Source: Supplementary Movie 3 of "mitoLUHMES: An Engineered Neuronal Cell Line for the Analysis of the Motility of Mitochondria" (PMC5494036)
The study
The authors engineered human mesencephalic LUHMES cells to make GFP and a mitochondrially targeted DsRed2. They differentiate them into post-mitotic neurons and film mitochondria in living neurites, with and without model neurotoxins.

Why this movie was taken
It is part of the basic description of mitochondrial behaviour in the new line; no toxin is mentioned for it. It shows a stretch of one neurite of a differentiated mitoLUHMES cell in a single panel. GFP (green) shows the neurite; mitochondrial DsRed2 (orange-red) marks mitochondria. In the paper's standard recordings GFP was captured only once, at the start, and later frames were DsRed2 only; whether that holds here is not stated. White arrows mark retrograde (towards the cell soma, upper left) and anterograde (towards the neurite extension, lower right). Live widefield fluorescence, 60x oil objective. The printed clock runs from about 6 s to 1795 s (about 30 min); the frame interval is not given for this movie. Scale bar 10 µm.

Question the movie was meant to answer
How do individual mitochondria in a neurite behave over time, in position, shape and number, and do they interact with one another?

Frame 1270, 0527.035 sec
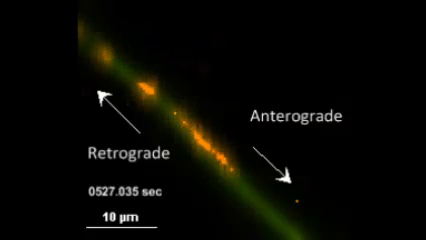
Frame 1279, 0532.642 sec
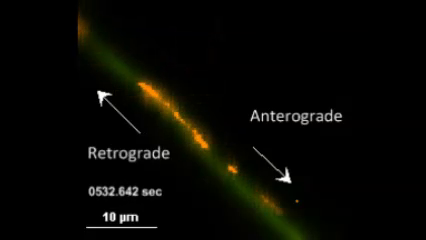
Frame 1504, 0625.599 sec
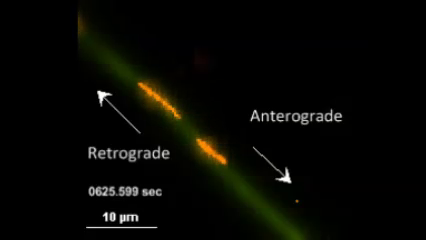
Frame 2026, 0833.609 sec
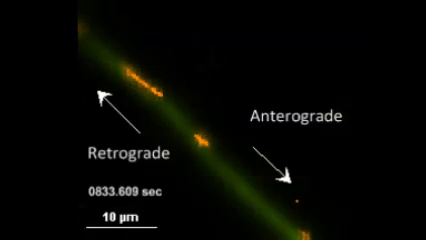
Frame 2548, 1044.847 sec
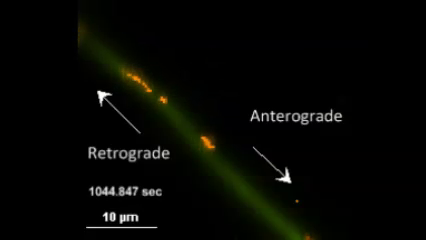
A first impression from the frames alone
A roughly 7 µm mitochondrion relocates several micrometres as one unit and stops again, although its profile was notched just before. Seen: both ends shift about 4 µm toward the soma (783-797 s in the notes) with length nearly kept, then it is still again. Right before, at 780 s, the soma-side part is thin and dim and a step separates it from a thicker distal part; at 828 s it looks uniform. Inference: co-movement supports one fused organelle being undocked and redocked, while the notch leaves open two tightly linked organelles or a small passenger overlapping it. Reversible detachment of a long stationary mitochondrion is rarely caught with both ends visible.

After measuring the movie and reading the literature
A parked long mitochondrion shifts and parks again
In one human neuron's neurite, a roughly 7-micrometre mitochondrion that had sat still for about two and a half minutes slid about 4 micrometres towards the cell body within about 14 seconds, both ends nearly together, and stopped again: one example of ordinary stop-and-go movement, with its cause untested.

What could not be tested comes first: continuity of the organelle (photobleaching) and the cause of the move (anchor or motor markers). The claim rests on one event in one neurite.

The move itself is clear. The kymograph shows a bar at about 10-17 µm that steps towards the soma between 783 and 797 s and then stands still. Its ends shift 3.4 and 4.1 µm, starting, slowing and stopping in the same ~3 s samples, at 0.25-0.3 µm/s. The neighbouring mitochondrion stays put, excluding drift. Length falls from 7.7 to about 7.0 µm, and more at a stricter threshold, where the soma-side end also pauses for one interval while the distal end advances. The soma-side tip goes out of focus there, a likely but unproved reason. Summed signal is about 7% lower afterwards.

The notch is also present, as an intermittent thinning. A deep dip occurs in 5 of 7 samples just before the move against 8 of 43 earlier, three of the five at 4.8-4.9 µm from the distal end, and two of four moving samples have one at 5.1-5.3 µm. That enrichment speaks for a joint or thin spot; its disappearance at 771 and 774 s, the near-saturated compressed display and a window chosen after the fact speak for caution. It did not mark the later division, which fell 1-2 µm from the distal end at about 890 s. A small passenger is not the cause: one crossed at 752-763 s, and its signal was gone by 766 s.

The history favours one fused mitochondrion: a mobile tubule bridged two parked mitochondria around 524-540 s, the product parted from the lower one around 625 s, and it rested about 155 s. I put this at about 75%, with two tightly joined mitochondria at about 20%. Undocking and redocking is inference only. A trigger by the earlier passer is one coincidence and I do not claim it.

Elsewhere, no long mitochondrion moved and re-parked in 4 scorable movies; one shorter parked mitochondrion set off in Movie 4. In this movie a small fragment also jumps about 2.5 µm near 1250 s. The source paper reports discontinuous motion, but the parts read do not describe this event. Its Fig. 5 shows control retrograde mitochondria only to about 4 µm, so this one is outside the plotted range, though it might have been scored as static. Switching between standing and running is established for axonal mitochondria.

Verdict: a clean single example of known stop-and-go behaviour in an unusually long organelle.

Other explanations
1) Two tightly apposed mitochondria moving together (about 20%). For: enriched thinning at 4-5 µm, possibly travelling with the body, and an origin from more than one mitochondrion. Against: no full gap opens; later division elsewhere. Not excluded without photobleaching.
2) Small passenger overlying it at 780 s (about 3%). A retrograde mitochondrion crossed at about 752-763 s (about 1.2 µm/s by eye) and brightened the total to 14,000-15,500, but the signal was back to about 10,000 at 766 s.
3) Stage or neurite drift, or a splice (<2%). Neighbour fixed, clock continuous, intermediate positions seen.
4) Focus, compression or contrast stretch as a cause of the notch: may contribute, since dips flicker and occur earlier in 8 of 43 samples; it does not obviously explain the enrichment.
5) Passing mitochondrion as trigger (about 3%, not exclusive of the main reading). It crossed about 20 s before the move without stopping. One coincidence; passages elsewhere in the kymograph often show no shift by eye, but I did not count them.

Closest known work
Nearest opened: PMC5084152 (passages). Same: axonal mitochondria switch between stationary, dynamic pause and anterograde or retrograde running; pauses typically <15 s. Differs: no long organelle with both ends followed.
PMC6579510 (passages): zebrafish axons, directed runs alternating with stationary states; fast runs about 2.5 s, 1.5-2.1 µm. Differs: point-tracking of moving mitochondria.
PMC4930613 (passages): anchoring by DISC1/syntaphilin; displacement of at least 2 µm in 2 min counts as motile, a criterion this event would pass.
PMC4798454 (opened, a one-paragraph abstract): fission tends to follow fusion; oversized mitochondria divide.
PMC5494036 (source, partly read): same kind of discontinuous motion; event not described in what was read.
Not opened, abstract openings only: PMC8216566 (model; pools interchange by halting and restarting entire mitochondria) and PMC4705540 (fusion/fission of stationary and moving mitochondria in fly axons).
Left as new: only the single instance, a ~7 µm fused body with both ends visible, moving retrograde and re-parking in LUHMES.

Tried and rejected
Drift, splice, repeated frames: rejected.
Passenger at 780 s: rejected, the passer's signal was gone by 766 s.
Notch as the later division site: rejected, the cut is near the distal tip.
Notch as pure noise: my first reading; weakened by the counts (5 of 7 vs 8 of 43; 3 of 5 at 4.8-4.9 µm), though the window was chosen because a notch had been reported there.
A first notch statistic was discarded because its fixed limits ran past the organelle's edge once it moved.
Automatic search in Movie 1: 399 mostly spurious pairs, not usable. First Movie 5 kymograph hidden by annotations, redone with them masked.

